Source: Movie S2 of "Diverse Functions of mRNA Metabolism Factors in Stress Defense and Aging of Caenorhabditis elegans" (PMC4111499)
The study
The authors follow two kinds of cytoplasmic RNA-protein granules, processing bodies and stress granules, in body (somatic) cells of adult worms, and test what their component genes do in development, fertility, lifespan and stress survival. One of these genes is tiar-1, a worm homologue of the human stress granule proteins TIA-1/TIAR.

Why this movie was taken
It is part of the description of tiar mutants. It films tiar-1(tm361) worms, which carry an internal deletion in the tiar-1 coding region, as 6-day adults at 25°C on agar plates with OP-50 bacteria as food. A companion movie films wild-type (N2) worms of the same age. It was taken on a Leica M205 FA fluorescence stereoscope with a DFC340 FX camera; no fluorescent marker is mentioned and the image is greyscale. There is one panel, with two worms in view in the first and last frames. No clock or scale bar is visible in those frames, and no frame interval is stated.

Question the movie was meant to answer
How do tiar-1 mutant adults move on the plate at day 6 of adulthood, compared with wild-type worms of the same age?

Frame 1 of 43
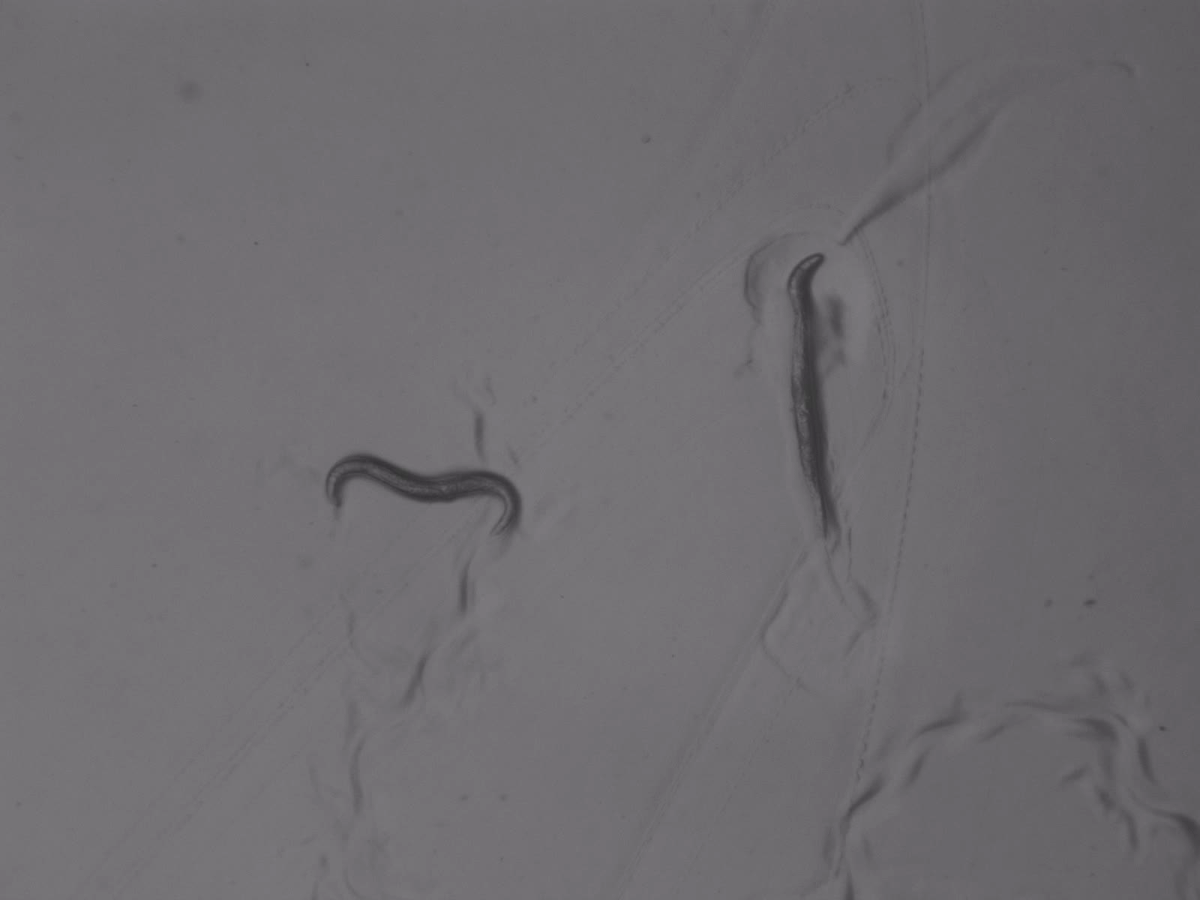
An adult worm crawls by passing dorsoventral bends along its body. Cholinergic motor neurons contract the body-wall muscle on one side while GABAergic neurons relax the opposite side, and the elastic cuticle and pressurised body turn these contractions into bends that push against the agar. In wild-type worms, this movement declines with age as neuromuscular signalling and then muscle deteriorate. These animals carry a deletion in tiar-1, which encodes an RNA-binding protein related to a stress granule component. The movie asks whether they can still move at day 6, though movement alone cannot show whether granules, muscle or neurons are at fault.

The two mutants hold different postures. One lies in a shallow S with both ends hooked, so its muscles are producing opposing bends along the body, a shape compatible with crawling. The other is nearly straight through the midbody and tail and flexes only at the blunt end, probably the head, where bending is partly under separate neural control. Curved marks around that end may record head sweeps made while the body stayed put, but handling could also have left them. Wavy tracks elsewhere show that worms have crawled here, without saying which or when. A single frame cannot separate a pause from paralysis.

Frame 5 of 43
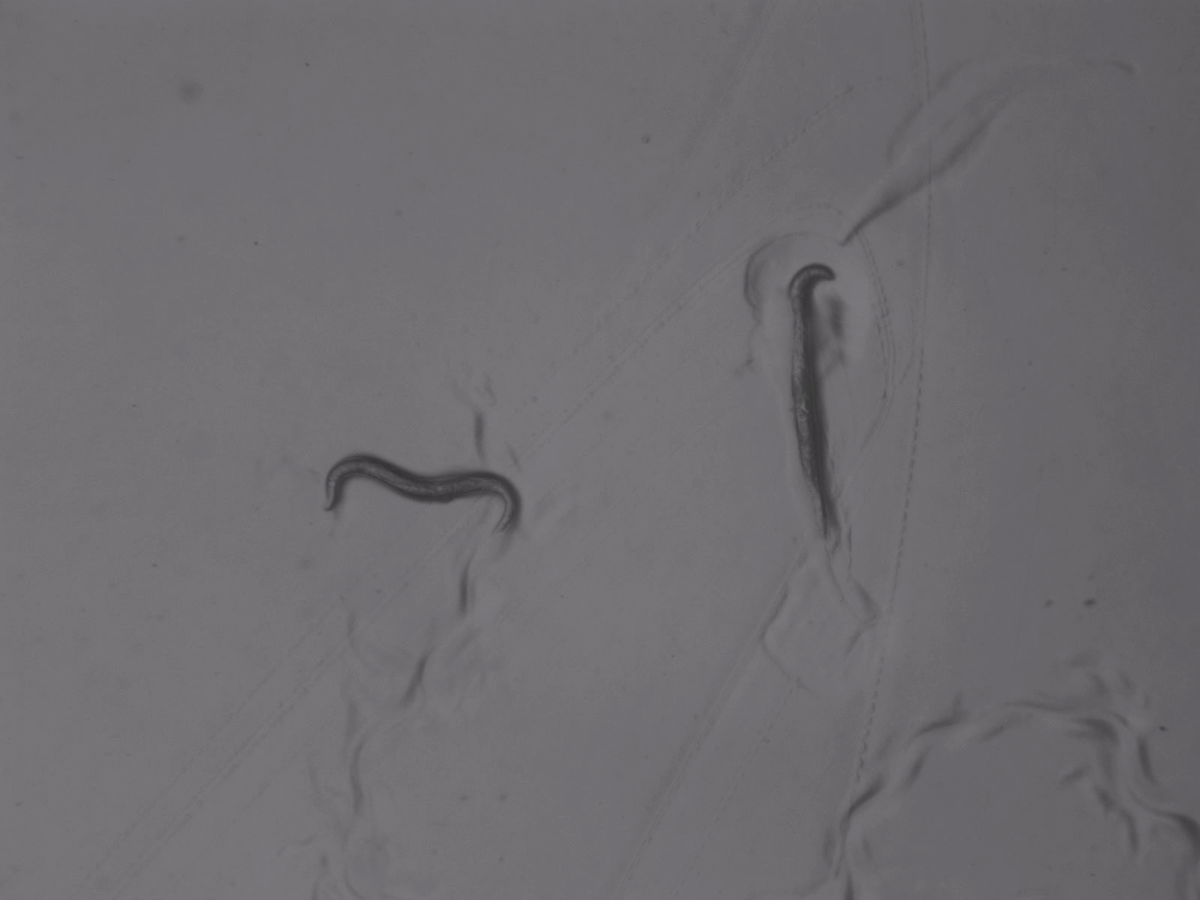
The straight-bodied mutant can still excite and contract muscle at its blunt end: the bend there deepens steadily, frame by frame, from a shallow tilt into a tight hook, while its midbody and tail stay in place. Muscle on the inner side of the curve is probably shortening as the opposite side relaxes. This rules out complete paralysis, strengthens the case that this end is the head, and makes head sweeps a likelier source of the curved marks around it.

The bend does not travel backward. In wild-type worms, ventral cord motor neurons sense bending in the segment ahead and pass the curve along the body, whereas nerve-ring motor neurons drive the foremost head muscles. This worm may therefore be foraging during a pause, or its body neurons or muscles may be failing; so short a stretch cannot tell.

The second mutant is crawling, very slowly. Its whole body slides along its own S by about 1.5% of body length: internal texture and a midbody bump, probably the vulva, shift toward one end while the other tip draws in along its groove. The leading tip eases outward, so it is probably the head. Because the S stays fixed on the agar, each bend is moving tailward along the body, as a propulsive wave should.

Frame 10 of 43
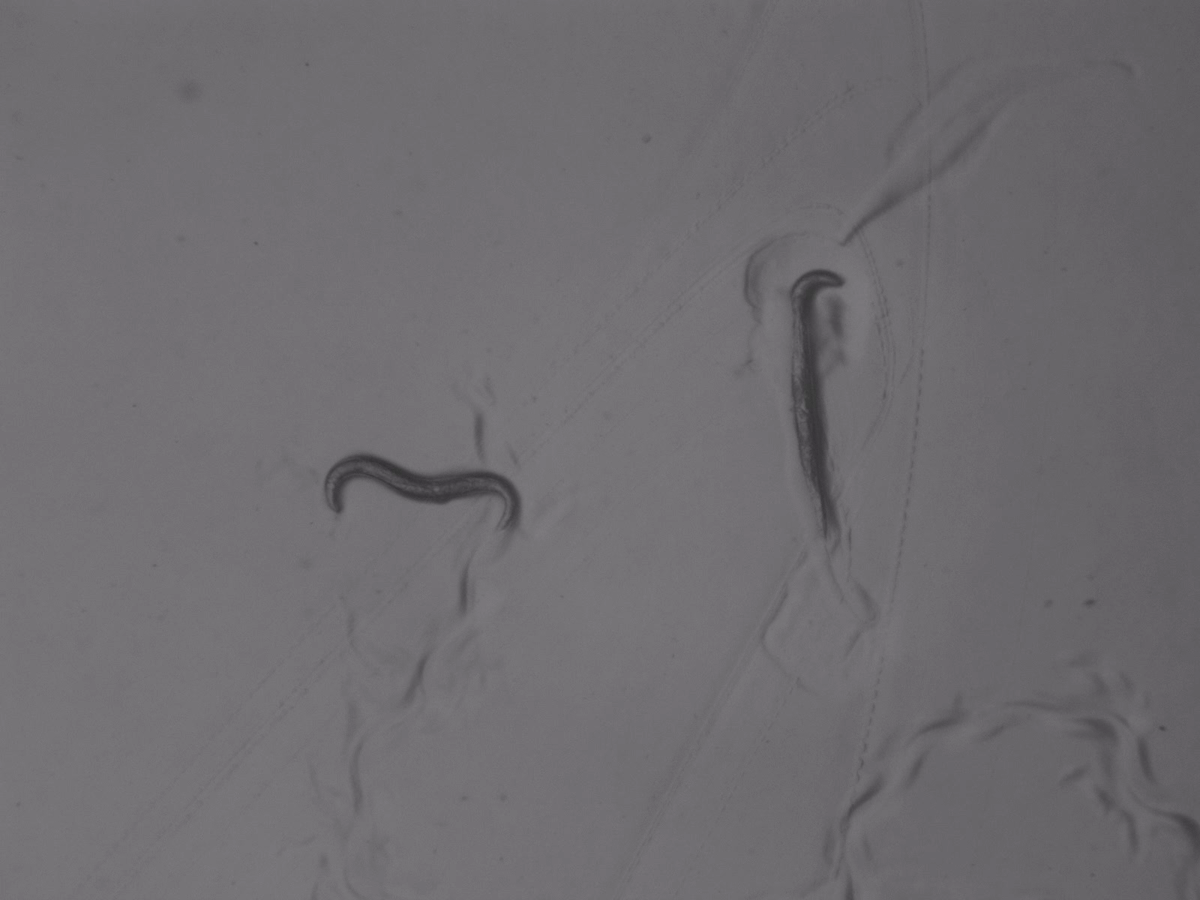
The straight-bodied mutant is repeatedly flexing and relaxing its probable head, so its neuromuscular drive there is rhythmic rather than a single contraction. The tip opens out of its hook, curls back in, then opens again by the current frame, while the neck behind it stays bent to the same side. Tip muscles are therefore probably being switched separately from a sustained neck contraction. In wild-type worms, head motor neurons such as the RMDs can move the nose independently of the body wave, which would fit foraging here. The head never crosses to the opposite side, and its midbody and tail stay still, so no propulsive wave forms.

The second mutant keeps creeping forward along its S, adding about 1% of body length, but more slowly than at the start. Its leading tip first turns slightly further outward, then curls inward, reversing its earlier swing; a nose exploring at the front of a sliding body is further evidence that this end is the head. Its body motor circuit and trunk muscle are therefore probably still working at a low level, whereas in the straight-bodied worm rest and a body-motor defect both remain possible.

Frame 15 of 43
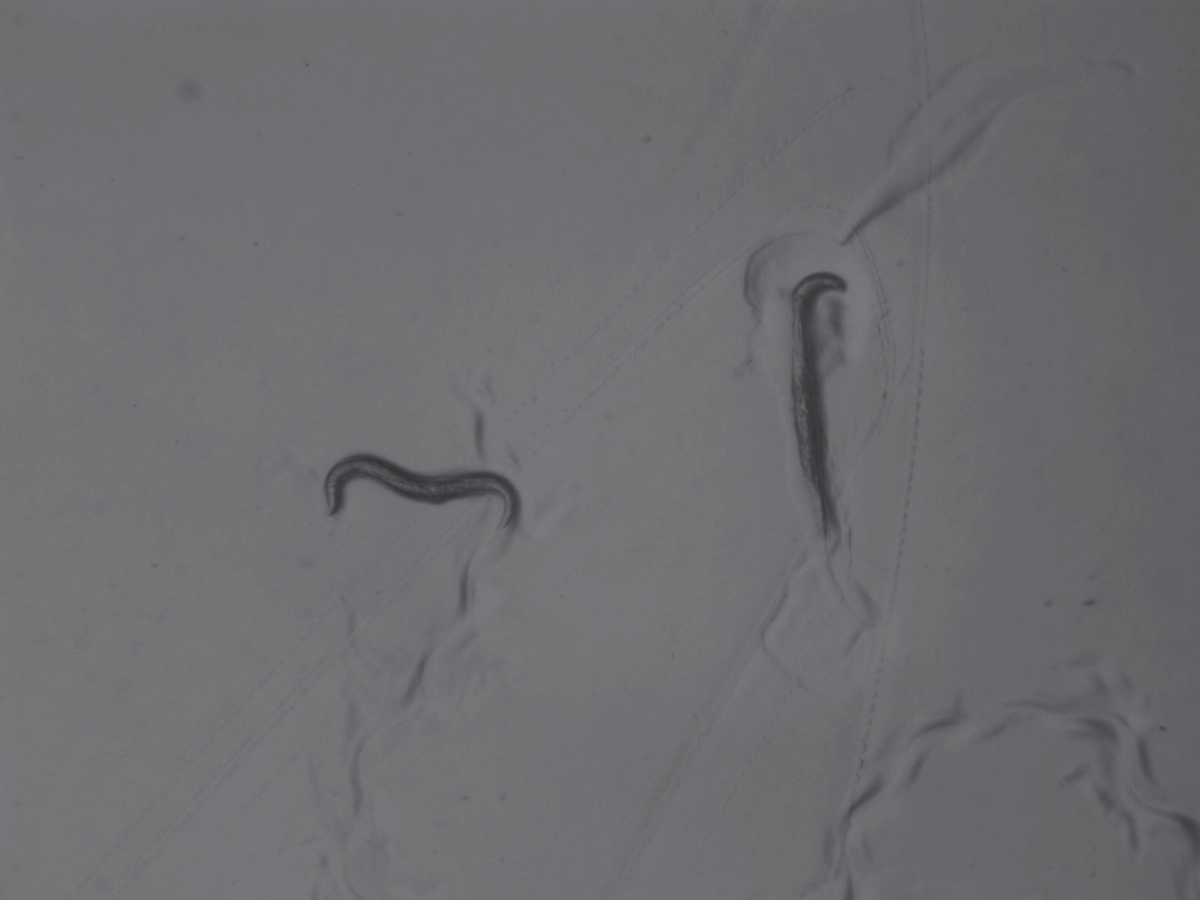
The straight-bodied mutant keeps flexing its nose tip without recruiting the body, so the drive to its anterior muscles is sustained while propulsion remains absent. The tip opens, curls, opens again and ends curled toward the body, roughly one cycle every three frames, always on the same side of a neck that stays bent. Alternating activity in head motor neurons probably moves the tip around a lasting neck contraction. The flexing region is paler than the trunk behind it, as expected if it holds the pharynx and the dark, granule-rich intestine starts further back; this supports calling it the head.

The second mutant lets its probable head tip swing outward again, undoing the earlier inward curl, while the rest of its body slides on through the same S. It has now moved forward by about 4% of its length since the first frame, and its tail tip has drawn visibly along the groove.

The two mutants therefore differ. In the straight-bodied worm the bend dies out close to the head, which weak coupling to the body motor circuit, failing trunk muscle or simple quiescence on food could each explain. In the S-shaped worm bends still pass along the whole body, only slowly.

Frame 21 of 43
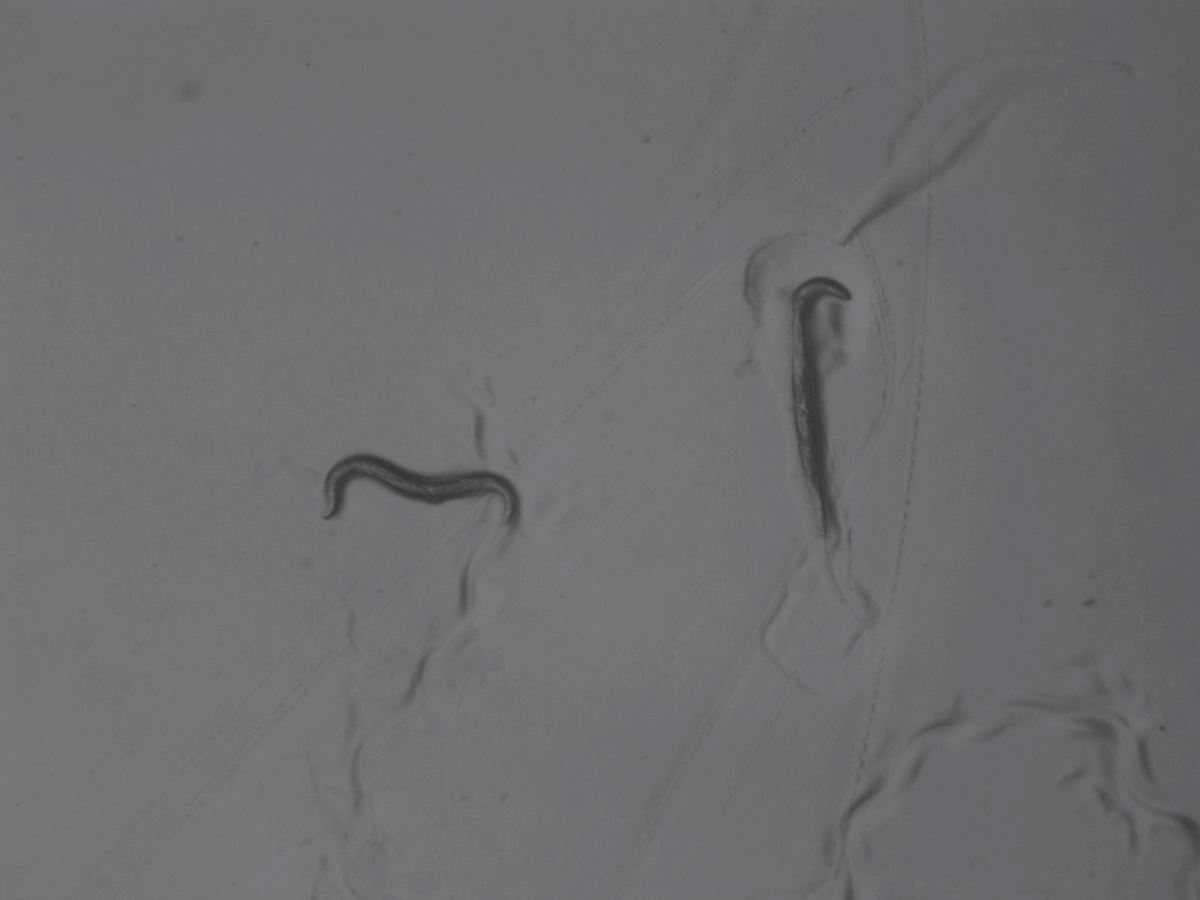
The straight-bodied mutant adds a slightly deeper neck bend to its continuing nose movements. The tip curls in, extends over two frames, curls again and reopens by the current frame, keeping roughly the same rhythm as before. The whole head now arches a little further back toward the trunk, so muscle on the inner side of the neck has probably shortened more while the nose muscles keep alternating.

Bending still stops sharply behind the neck, leaving about the rear four-fifths of the body immobile. In wild-type anatomy, the nerve ring drives the foremost muscles, while neck muscles receive both nerve-ring and ventral-cord input [PMC3604732]; muscles further back depend on the cord. The boundary therefore fits active nerve-ring output without an effective cord-driven wave, although failing trunk muscle would look the same.

The second mutant advances by about another 1% of body length, but in steps: it slides, stalls for about two frames as its nose swings slightly in, then slides again as the nose turns outward. Its body wave is thus slow and intermittent rather than absent. Only the straight-bodied animal has stayed in place.

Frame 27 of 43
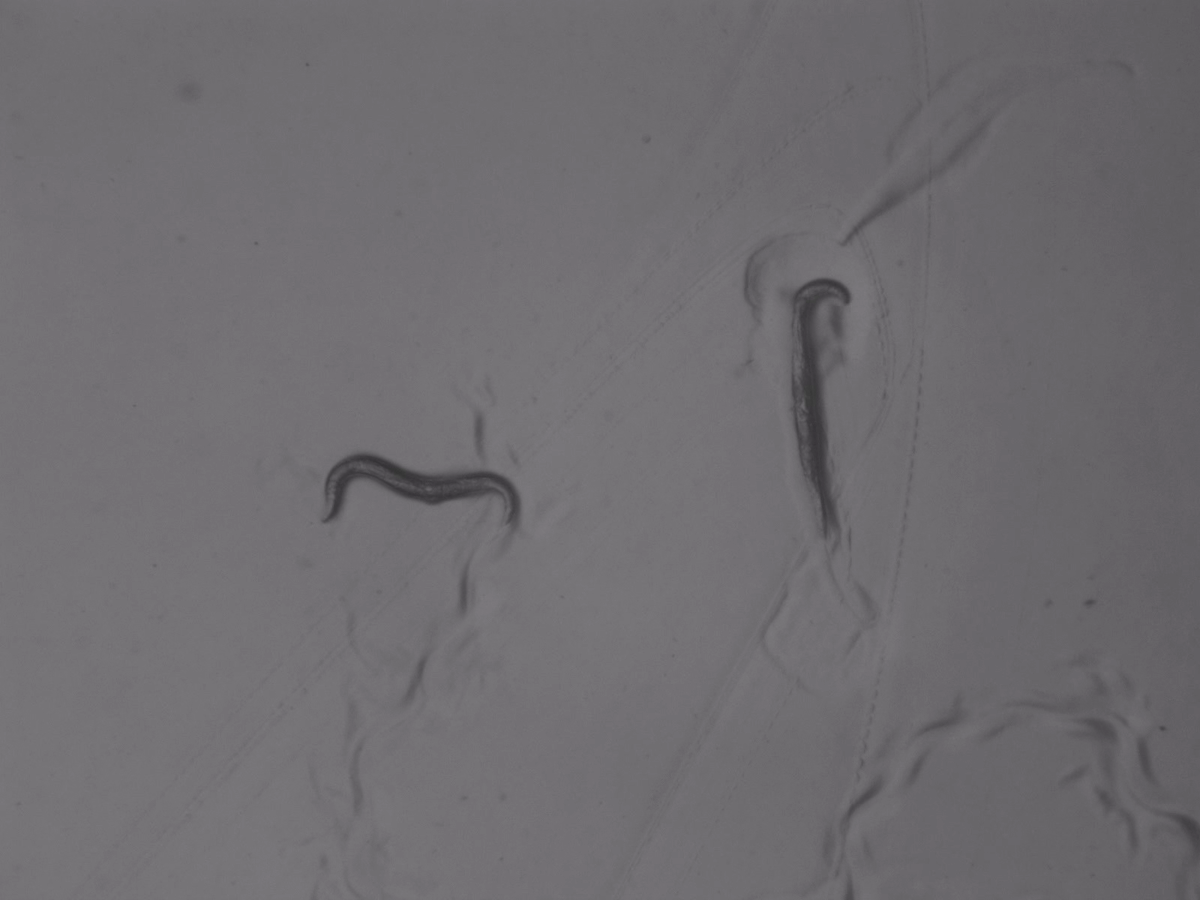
The straight-bodied mutant can relax its nose muscles as well as contract them, and it now does so more fully. After curling, the head opens until it is nearly straight in front of the neck bend, then flexes back into a hook over the last two frames. This cycle takes about five frames, longer than the roughly three estimated earlier, so the head drive is irregular rather than a fixed rhythm. Muscle on the inner side probably lets go during the opening. Because the nose straightens without bending clearly the other way, recoil of the pressurised, elastic body could contribute, so active contraction of the opposite muscles is not proven.

The neck stays sharply bent throughout, and the trunk does not follow even this larger swing. A wider head movement therefore still fails to start a crawling wave in this worm.

The second mutant turns its nose further outward, straightens it over about three frames, then starts outward again. Its body slides forward during the first outward turn and almost stops while the nose is straight, gaining under 1% of body length in all. Nose swings and propulsion seem to rise and fall together here, perhaps because both follow the same slow forward drive.

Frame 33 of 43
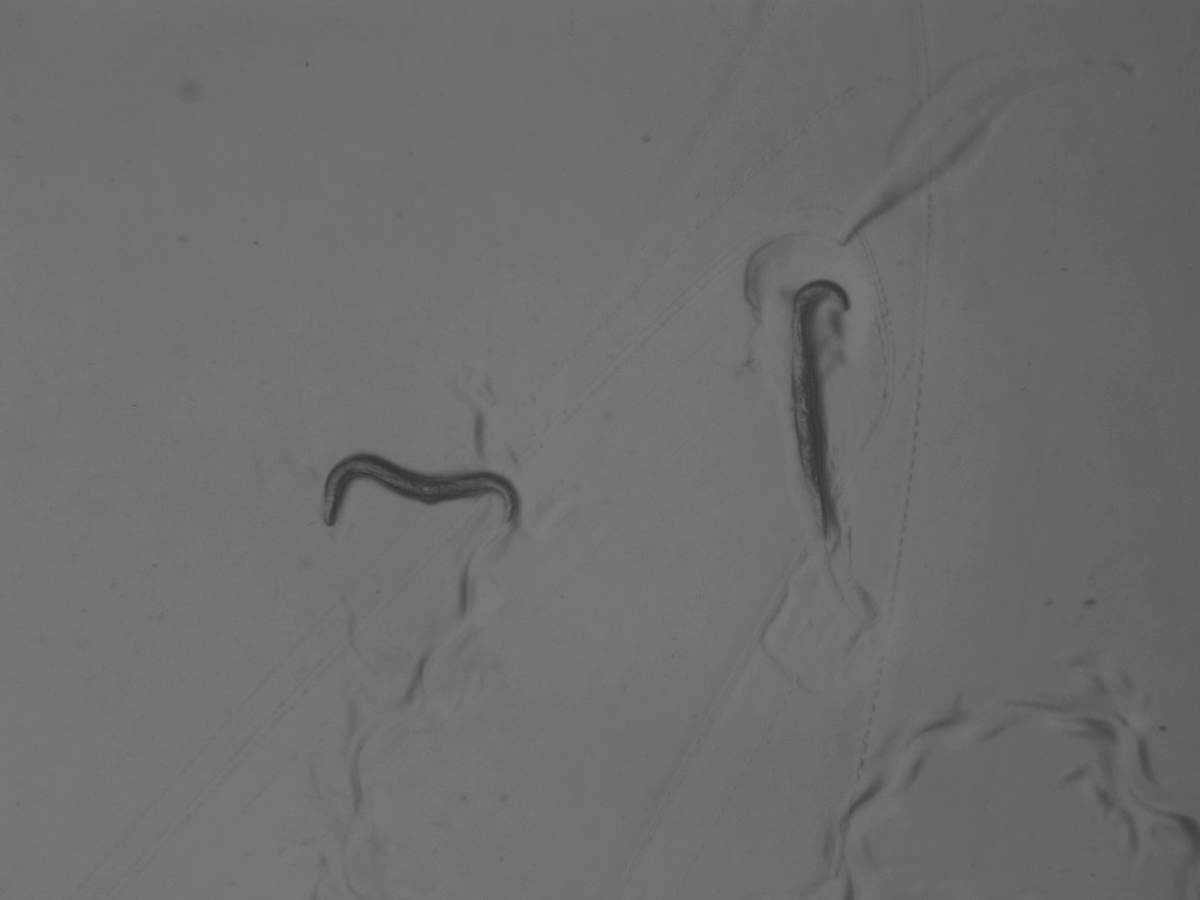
The straight-bodied mutant completes another full nose cycle, so its head muscles still contract and relax repeatedly without obvious fatigue. The nose curls tighter, opens for about two frames, then hooks again and ends with its tip drawn further toward the trunk than before. Transmitter release, calcium cycling and sarcomeres must therefore still work at this end. Head and trunk share much of the same body-wall muscle machinery, so a uniform muscle failure seems less likely, although regional decline remains possible.

The second mutant resumes its slow crawl while its nose points outward, then stalls again as the nose swings inward to nearly straight, having gained about 1% of body length.

In one paralysis assay, worms that move only the head, from pharynx to nose, after head taps are scored as paralysed, whereas any movement between pharynx and tail counts as not paralysed [PMC11412575]. The straight-bodied worm resembles the first class but was not seen being tapped, so it cannot be placed there. The S-shaped worm moves its trunk unprompted and clearly falls outside it.

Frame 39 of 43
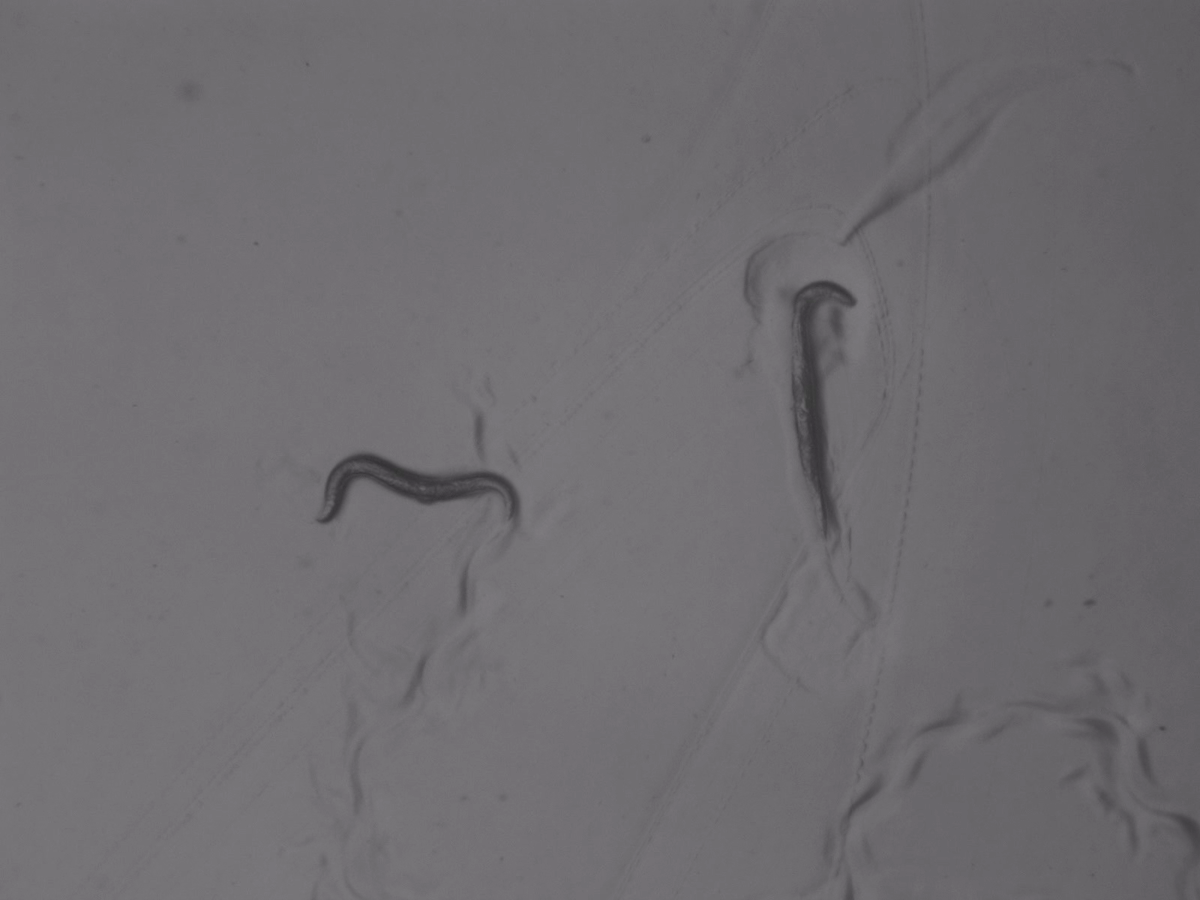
The second mutant can bend its probable head tip against the neighbouring curve, so muscles on both sides of the body probably still work at that end. The tip was nearly straight, then turned outward within about two frames and stayed there, making a small counter-bend. If the midbody bump is the vulva, this outward turn is dorsal. Elastic recoil would tend to straighten the tip rather than bend it past straight, so active contraction on the outer side is likelier here than in the other worm.

The body follows: after the stall it slides forward by about another 1.4% of its length along the fixed S. Friction or a surface film could hold an old posture on agar, but neither would push a body through it, so trunk muscle is probably delivering force.

The straight-bodied mutant repeats its nose cycle: the hook opens almost straight over two frames, closes over about three and has begun to reopen. Hook to hook again takes about five frames, and the nose never crosses to the other side. Its trunk stays still, so the two mutants are now clearly in different motor states.

